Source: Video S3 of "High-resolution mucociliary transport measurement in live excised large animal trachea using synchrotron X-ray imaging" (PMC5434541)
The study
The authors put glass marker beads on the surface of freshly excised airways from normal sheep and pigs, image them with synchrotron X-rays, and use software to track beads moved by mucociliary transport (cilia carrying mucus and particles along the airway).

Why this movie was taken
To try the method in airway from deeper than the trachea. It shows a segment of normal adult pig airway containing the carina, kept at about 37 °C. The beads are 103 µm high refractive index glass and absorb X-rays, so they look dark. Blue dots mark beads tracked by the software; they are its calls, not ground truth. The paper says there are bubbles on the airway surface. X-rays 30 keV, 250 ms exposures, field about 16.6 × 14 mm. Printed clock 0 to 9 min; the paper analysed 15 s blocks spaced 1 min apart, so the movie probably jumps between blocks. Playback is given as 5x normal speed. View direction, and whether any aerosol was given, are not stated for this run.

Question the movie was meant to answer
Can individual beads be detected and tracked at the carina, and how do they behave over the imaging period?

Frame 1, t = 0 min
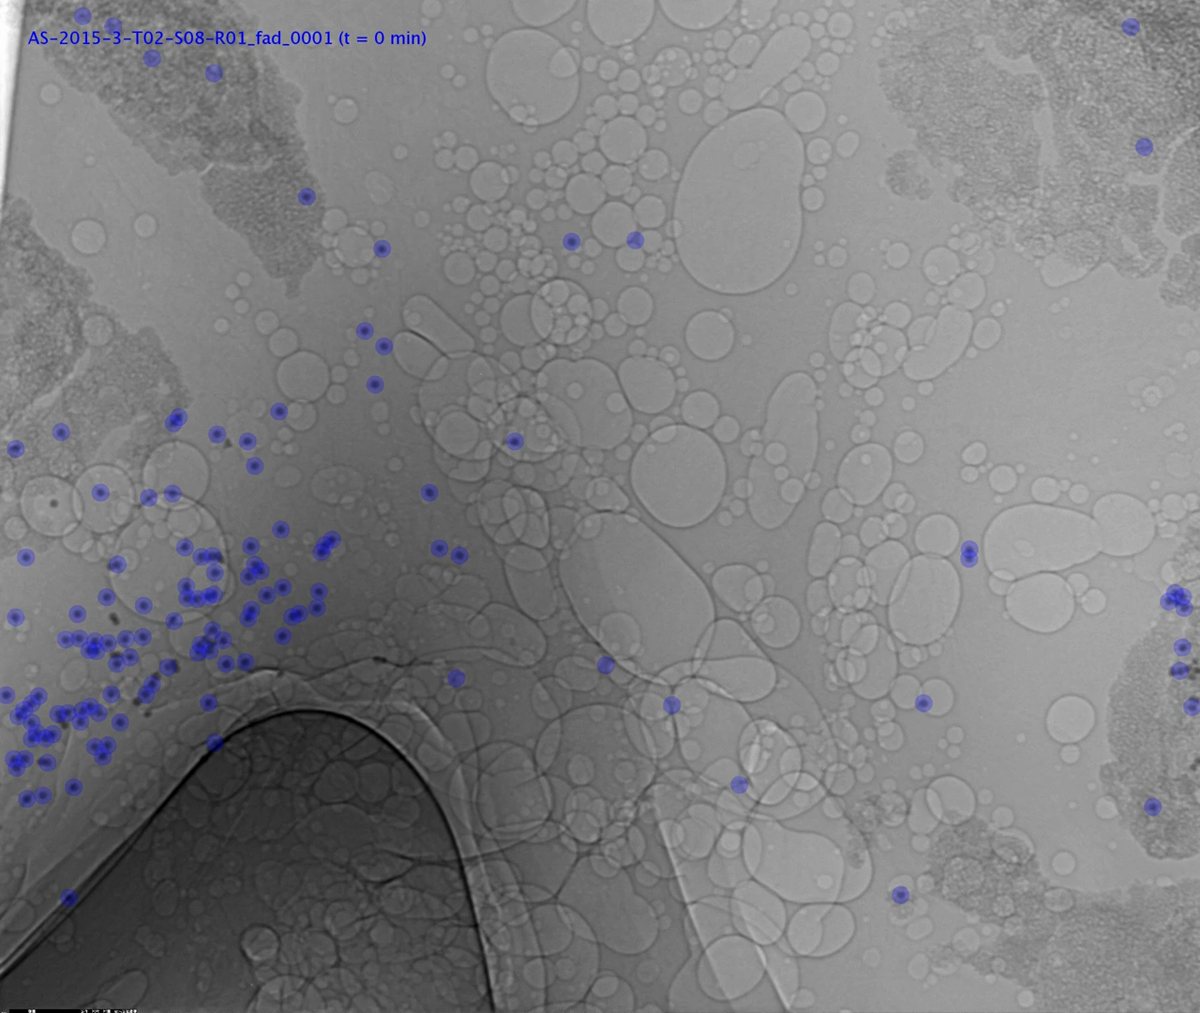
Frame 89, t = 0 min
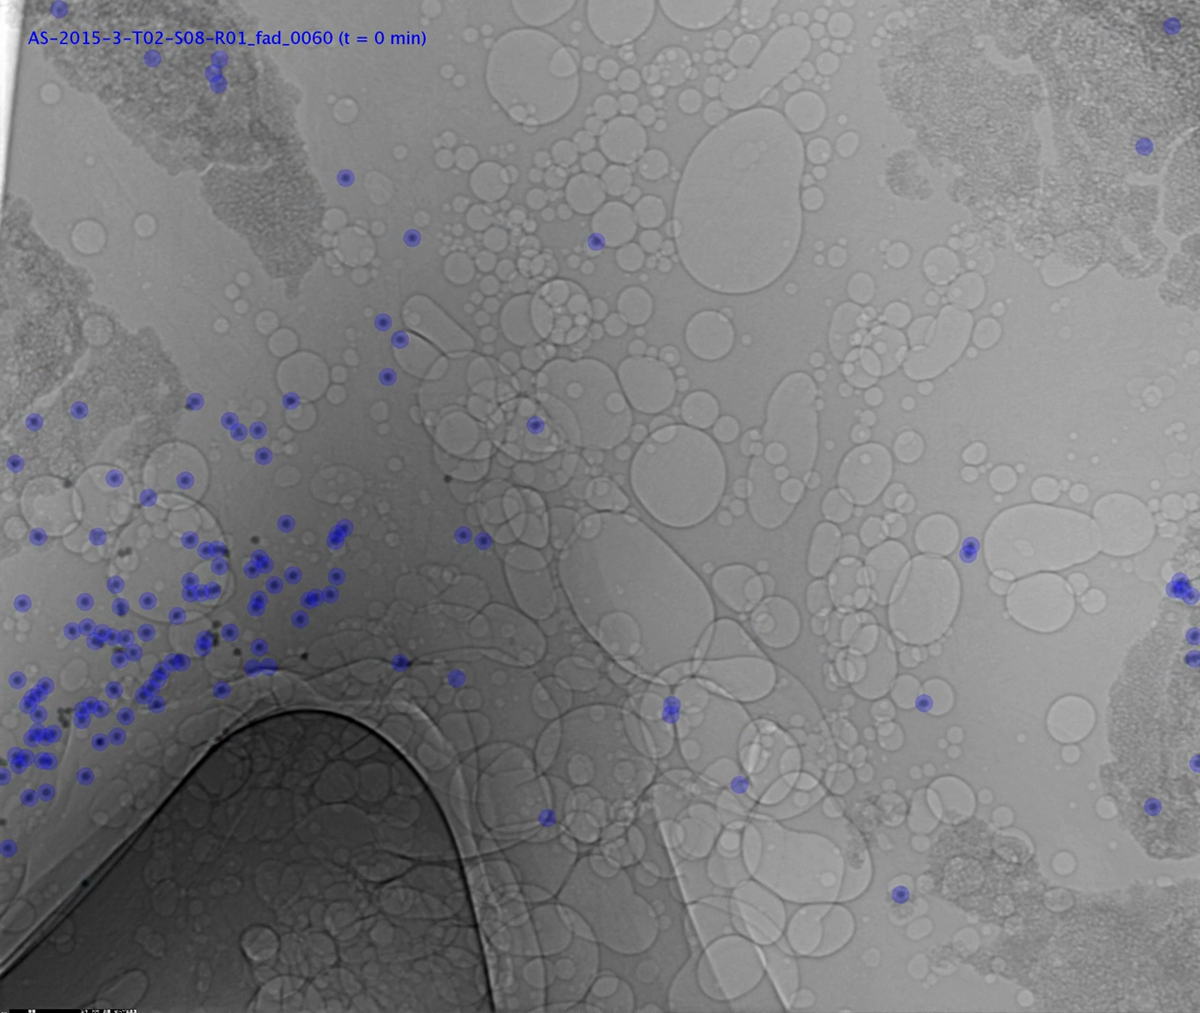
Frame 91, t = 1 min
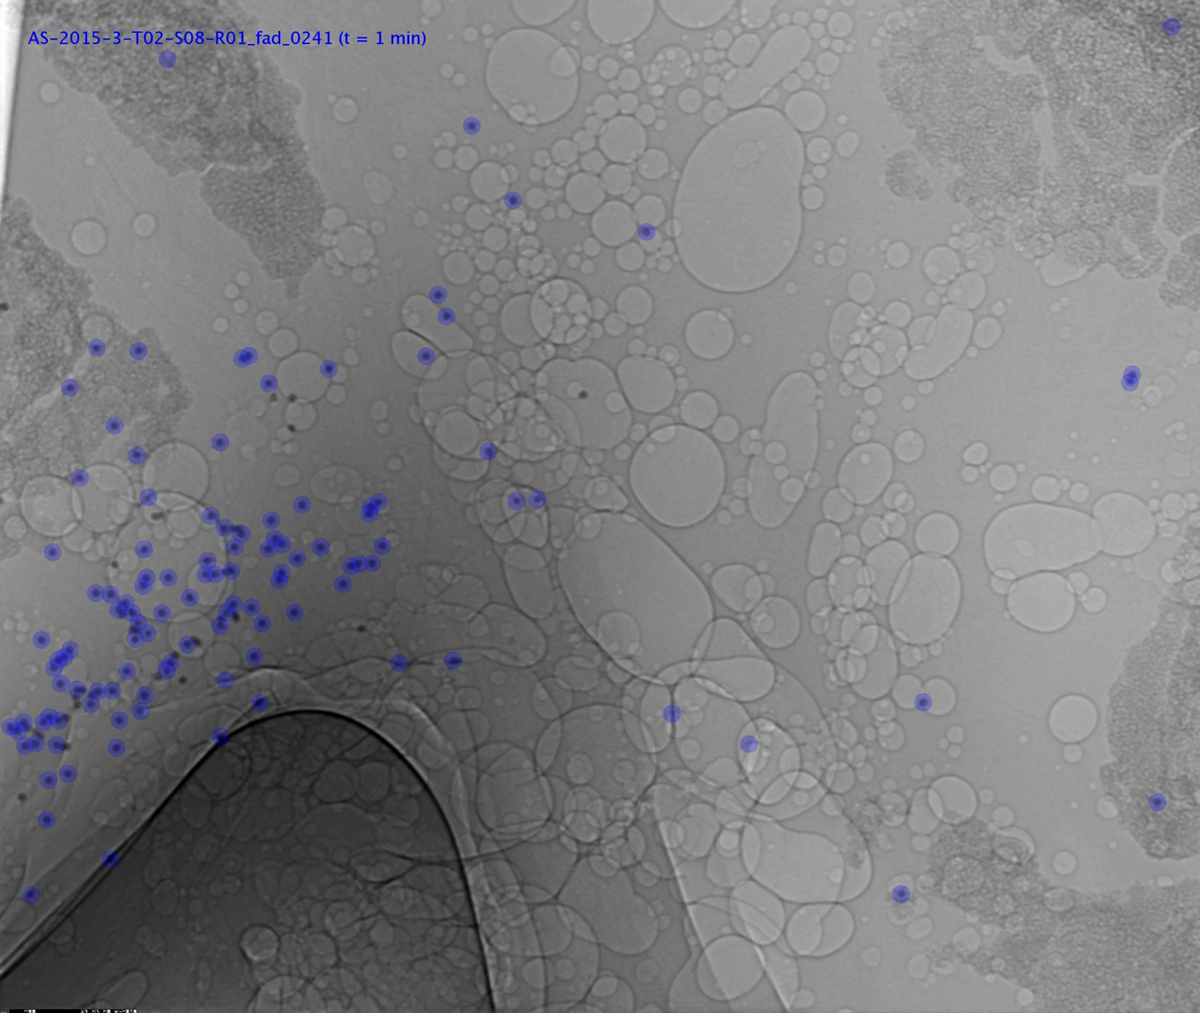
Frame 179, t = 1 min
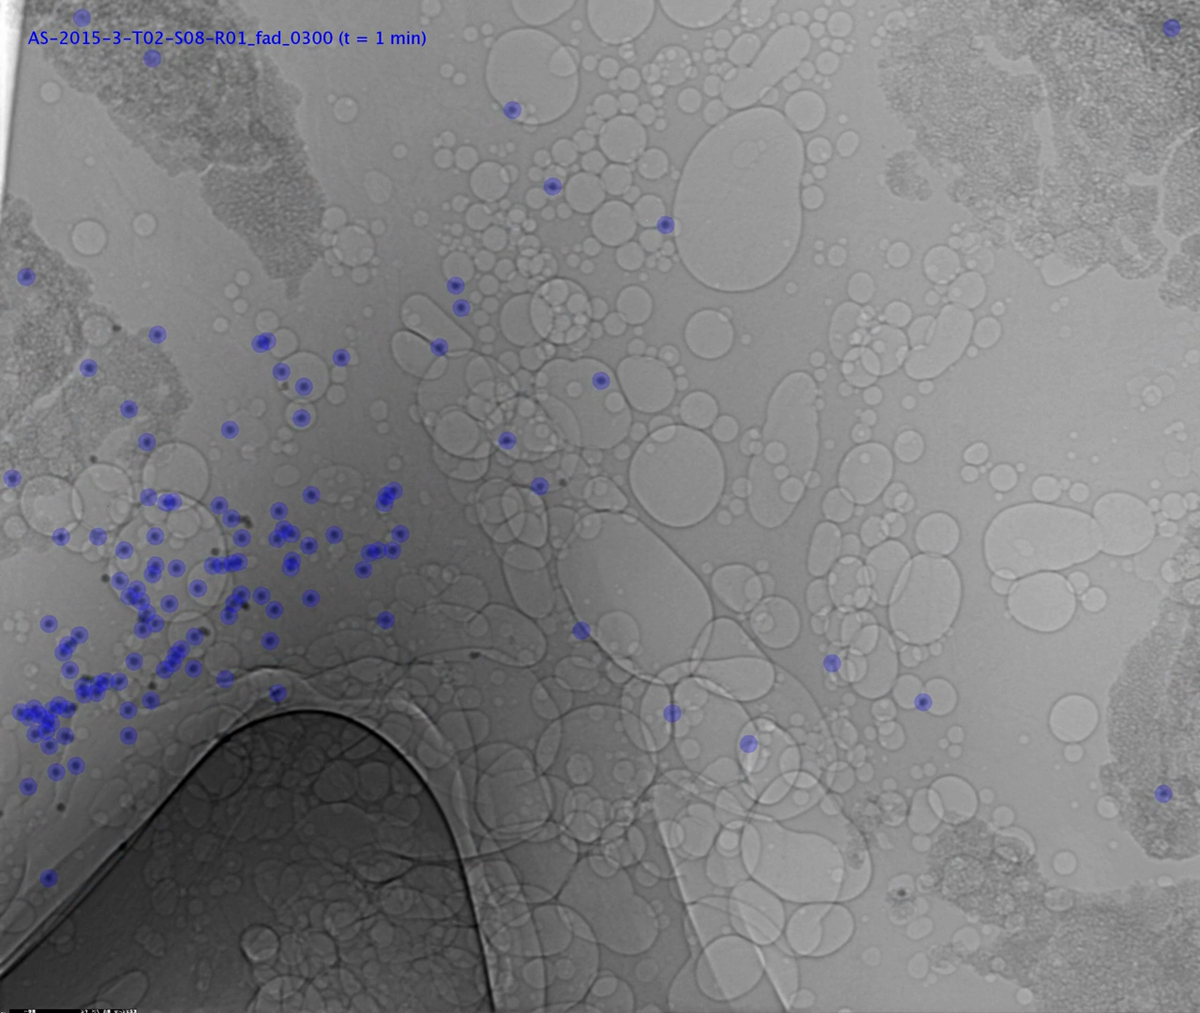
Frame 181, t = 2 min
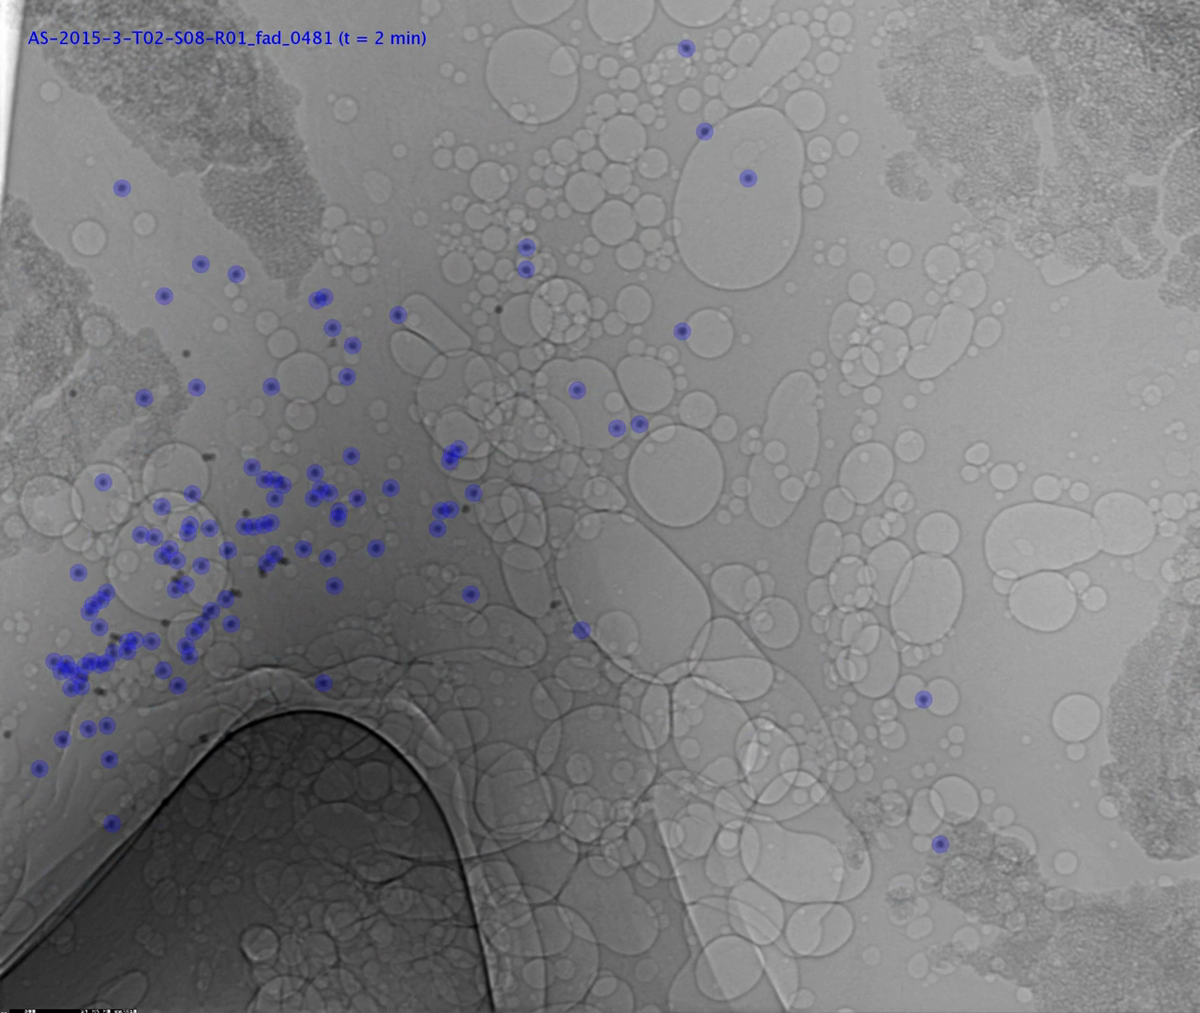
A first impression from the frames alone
Transport rises smoothly and almost exponentially, doubling about every 2 min. Seen in frames: following the crowd, my notes give about 1 mm/min near 1.5 min, 2 near 3.5 min, 4 near 5.5 min and just over 6 at 7 min. Beads crossing the same midway stretch rose from about 0.6 at 0 min to 2.4 at 4 min, a similar doubling time, so this is not only beads reaching faster ground. Speeds averaged over the unseen gaps mostly fall between those of the neighbouring blocks, so the rise seems to continue through the gaps. A bead arriving long after the crowd, on the slow low flank, still makes about 3 mm/min against about 0.8 there at the start, so losing the bead load need not be the cause. Inference: a system recovering with growing positive feedback (thinner or better hydrated mucus, or rewarming) would look like this, whereas simple relaxation to a plateau should decelerate. The cause is unknown.

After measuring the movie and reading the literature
Crowded airway beads start slow, then speed up
In one pig airway, deposited beads sped up over six minutes, about 6.6-fold at matched places in the crowd and 2.2-fold for lone beads, so the rise is real but depends partly on crowding and is not a clean exponential.

The cause of the speed-up cannot be tested here: no movie changes bead density, humidity, temperature or beam, and mucus is invisible. One test also came out against my reading, as given below.

The first reader saw beads at a pig carina speeding up almost exponentially, doubling every two minutes. I tracked the beads independently of the paper's software. The speed-up is real: the main crowd goes from 0.54 to 4.77 mm/min in 6 min, doubling in about 2.1 min if an exponential is fitted along its path. Drift, clock and faster ground do not explain it, because later beads are faster at the same places.

The shape differs. Over blocks 0-5 a straight line fits better; the exponential wins only with blocks 6-7 included. At fixed places the crowd prefers a linear law, and lone beads cannot tell the two apart. Speed does not grow within 6 of 9 blocks, while 3 of 9 are undecided. Some places slow for a time. Runaway positive feedback is not needed.

Crowding matters at the start. In carina block 0, 9 of 9 lone beads (9 of 10 with a looser cut) outrun their crowd neighbours, by a median of 1.5 times. In the sheep movie it is 11 of 12, median 1.18. In the pig trachea movie it is 9 of 15, not significant (9 of 11 under the stricter cut, p=0.065). After position adjustment, ten more neighbours mean speeds of 0.68, 0.73 and 0.61 times at block 0, in 3 of 3 movies; at block 3 none of the 3 differs from 1. Weaker penalties return later in the carina and pig trachea, and the pig trachea shows no clean convergence.

At matched carina places the crowd rises 6.6-fold by 6 min and lone beads 2.2-fold. Sheep lone beads stay flat while the crowd speeds up; pig trachea crowd speed doubles, then falls, and its lone beads slow. So the slower rise of lone beads is seen only at the carina. The first reader was right that losing the load cannot be the whole cause.

I infer that dense beads are held back until moving mucus carries them as a raft, on top of a slower recovery. Density and place remain partly confounded, with one run per airway.

The paper gives no carina speeds: Fig 7 is one frame, and Fig 4 pools trachea runs, including an unremarked early sheep rise. The nearest opened work reports single beads waiting for mucus strands in pig trachea. What is left as new is the early, fading density penalty and the carina time course.

Decisive test: sparse and dense deposits on one surface, imaged continuously with logged humidity and temperature.

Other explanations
- Tissue-wide recovery (rehydration or rewarming) as the sole cause, about 30%. For: carina lone beads rise 2-3 fold; ovine transport changes within seconds of an air humidity and temperature change and recovers (PMC7966670). Against: crowd and lone beads rise by different amounts (6.6 against 2.2), and sheep lone beads are flat. Not directly tested; likely the slower component.
- Local slow patch where the crowd was deposited, not crowding itself, about 10%. For: density and place overlap. Against: density penalty survives a quadratic position adjustment in 3 of 3 movies at block 0; coarse adjustment, so not excluded.
- Growing positive feedback, about 3%. For: the crowd-following curve over all 8 blocks fits an exponential best. Against: fixed-place crowd data prefer linear; block-to-block ratios 1.50, 1.72, 1.37, 1.36, 1.19, then 1.55; no growth within 6 of 9 blocks, 3 undecided.
- Faster ground or projection only, about 1%. For: beads further along are faster in each block. Against: fixed-place speeds rise.
- Clock, drift or tracking artefact, about 1%. For: some weak gap matches. Against: independent tracks, small drift, gap displacements.
- Beam effect or unreported aerosol: cannot be tested; no beam-off run and treatment not stated for this run.

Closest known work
Nearest: PMC13345036 (opened by keyword passages). In newborn pig trachea, 102 um particles stay static for a lag until mucus strands capture them, then move with them. Same: bead size, pig airway, delayed start then carriage. Differs: lag of individual beads, imaged once a minute, area chosen without significant aggregation. Left as new: a density-dependent early slowness fading within about 3 min, and the carina time course.
- PMC5596833 (passages opened): piglet mucus bundles move slowly and intermittently, thought to be anchored by MUC5AC. Same: hold-back. Differs: no bead crowds.
- PMC6662859 (passages opened): uncoated beads barely move in rat trachea before hypertonic saline; sticking suspected. Same: uncoated beads. Differs: rat, 20 um.
- PMC7966670 (passages opened): ovine transport stops in room air and recovers in warm humid air. Same: fast recovery. Differs: imposed air flow.
- PMC9060506 (abstract only): elastic strands recoil in CF pigs.

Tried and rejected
- Phase correlation for drift: right-hand bubble patch and one block-6 value were unreliable.
- Additive place-plus-time model for all beads: shows a slowing rise but mixes crowd and lone beads, so I split them.
- Gap matching by affine fit was weak at 4-5 and 6-7; a velocity-field match beat its scan background (best 0.22-0.50 against 0.00-0.10) but changed speeds at those gaps.
- Stricter crowd definition (10 or more neighbours, lone 2 or fewer): block 0 is 5/5 in carina and sheep and 3/3 in pig S2, none significant at those sizes; sheep block 1 reverses (0.83, n=2).
- My earlier wording that lone beads converge in all three movies was too strong and is withdrawn: pig S2 does not do so in the paired test.
- Block 9 is too sparse to use for a time factor.

